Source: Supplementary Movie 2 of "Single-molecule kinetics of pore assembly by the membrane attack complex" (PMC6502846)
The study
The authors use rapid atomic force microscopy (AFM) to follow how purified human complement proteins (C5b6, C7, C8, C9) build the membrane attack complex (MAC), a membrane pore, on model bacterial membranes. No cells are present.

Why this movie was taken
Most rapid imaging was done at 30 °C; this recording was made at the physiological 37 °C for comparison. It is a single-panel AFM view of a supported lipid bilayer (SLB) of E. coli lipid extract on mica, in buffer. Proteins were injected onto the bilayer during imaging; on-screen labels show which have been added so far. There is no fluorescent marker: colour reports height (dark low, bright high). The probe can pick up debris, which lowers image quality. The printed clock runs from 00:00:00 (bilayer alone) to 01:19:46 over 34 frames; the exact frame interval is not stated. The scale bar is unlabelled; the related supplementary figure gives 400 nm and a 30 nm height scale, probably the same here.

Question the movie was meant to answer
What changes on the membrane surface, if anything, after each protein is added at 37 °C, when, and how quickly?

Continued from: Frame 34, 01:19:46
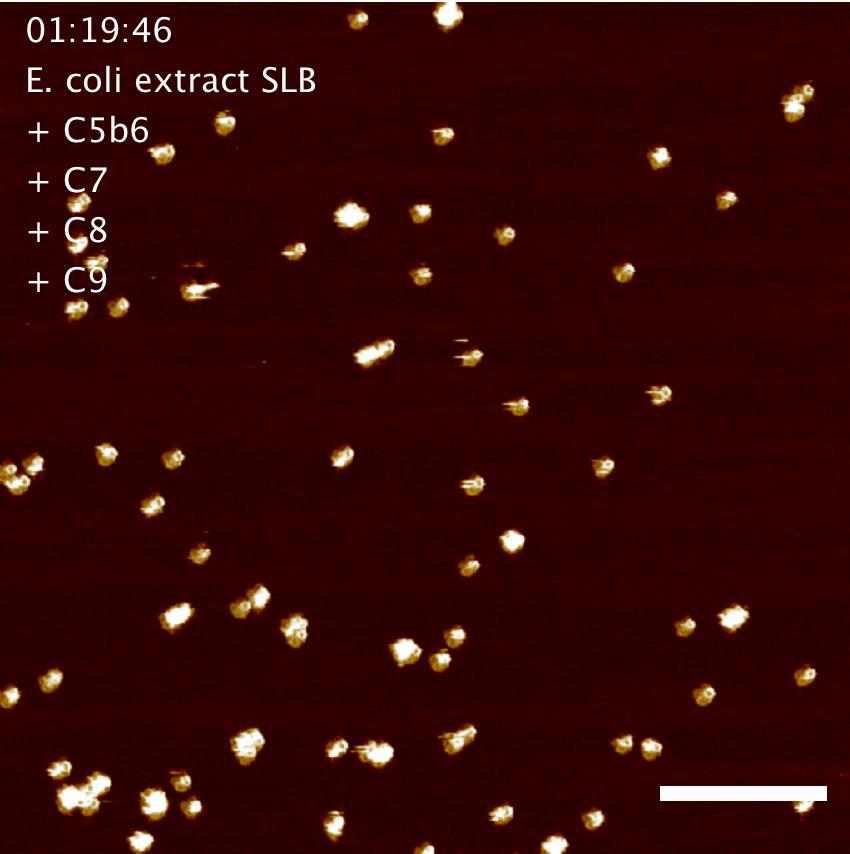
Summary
C7 anchors soluble C5b6 to lipid, C8 begins membrane insertion, and C9 then adds stepwise until about 18 copies complete the pore (known from other work). The bilayer was bare apart from a few pre-existing spots at 00:00:00, and stayed flat after C5b6 (labelled 00:06:33). A few irregular patches gathered with C7 (00:11:24), and tall clusters and shifting streaks accompanied C8 (from 00:15:57). Within minutes of C9 (00:22:49), many small deposits appeared, some with central dips by 00:29:36.

New assemblies came fastest at first and then thinned out. In one fixed stretch of membrane, roughly 20 sites before C9 became roughly 33 by 00:29:36 and 50 by the end. About eleven starts fell between 00:34:09 and 00:54:42, but only about five in the last 25 minutes, including one by 01:03:49, two by 01:08:23 and probably the last by 01:15:13. Where both scans were recorded, a late starter reached roughly single-MAC size within one or two 2 min 17 s scans. Most sites kept their relative positions and reappeared after the failed scan at 01:01:32, as firmly inserted pores should. A few moved, split or were swept by the probe. The surrounding bilayer showed no visible breakdown.

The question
This movie gives a good but partial answer. Lasting, ring-like assemblies become widespread only after C9. C5b6 alone leaves no detectable change (00:09:07), C7 leaves ambiguous patches (00:11:24), and C8 is accompanied by larger clusters without visible rings (through 00:20:32). C9-stage deposits appear from 00:22:49, look ring-like by 00:29:36, and accumulate at a falling rate for tens of minutes (00:34:09, 00:47:52, 00:59:16, 01:19:46).

In the companion 30 °C recording the bilayer stays almost bare through C7 and C8, and rings rise only after C9. The pre-C9 clusters here are therefore not a required step; warmth, or aggregates in this preparation, may explain them. The authors' fit gives pore appearance at 37 °C a time constant of 530 ± 109 s, about twice as fast as at 30 °C. Counts here agree that starts slow down, but their time constant depends heavily on how the pre-C9 clusters are treated, so they neither confirm nor refute the twofold difference.

Individual C9 additions and ring closure are not resolved, because each scan takes over two minutes. A single pore in the authors' faster 30 °C recording also takes about 2 min to rise. Mobile early complexes may go undetected and a doubled probe blurs counts.

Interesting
1. New deposits start far apart in time but grow quickly. This suggests that starting C9 addition, or converting mobile C5b-8 into a competent site, limits the rate. A built-in block on C9 self-assembly, released only on C5b-8 (PMC6093860), offers a mechanism. The thinning of starts would fit a finite pool of C5b-8 being used up. I'm fairly confident of the pattern, less of the cause. Varying the C9 dose, and washing out free C5b-8 before adding C9, would separate these.

2. Several late deposits arose beside older ones, for example against an older deposit at 00:34:09 and next to the MAC left of the scale bar at 00:41:00. This looks like seeding, but 19 late starts lay a median of about 160 nm from the nearest existing site, no closer than random placement would give (about 135 nm). Existing pores therefore show no sign here of recruiting neighbours, although so few events could hide a weak effect.

3. Large clusters formed before C9, and some later carried ring-like units at their edges. C5b-7 is known to aggregate in solution (PMC7351214), so clustered C5b-8 may give functional MACs alongside stalled or loosely held material; the probe probably stripped one cluster of its bulk at 00:36:26 but left its ring. In the authors' recording after an hour with C5b-8 at 37 °C, tall clusters and streaks likewise precede C9. Confidence is moderate, as debris could contribute. Labelled C8 and C9 imaged together with AFM, plus controls omitting C5b6, would test this.

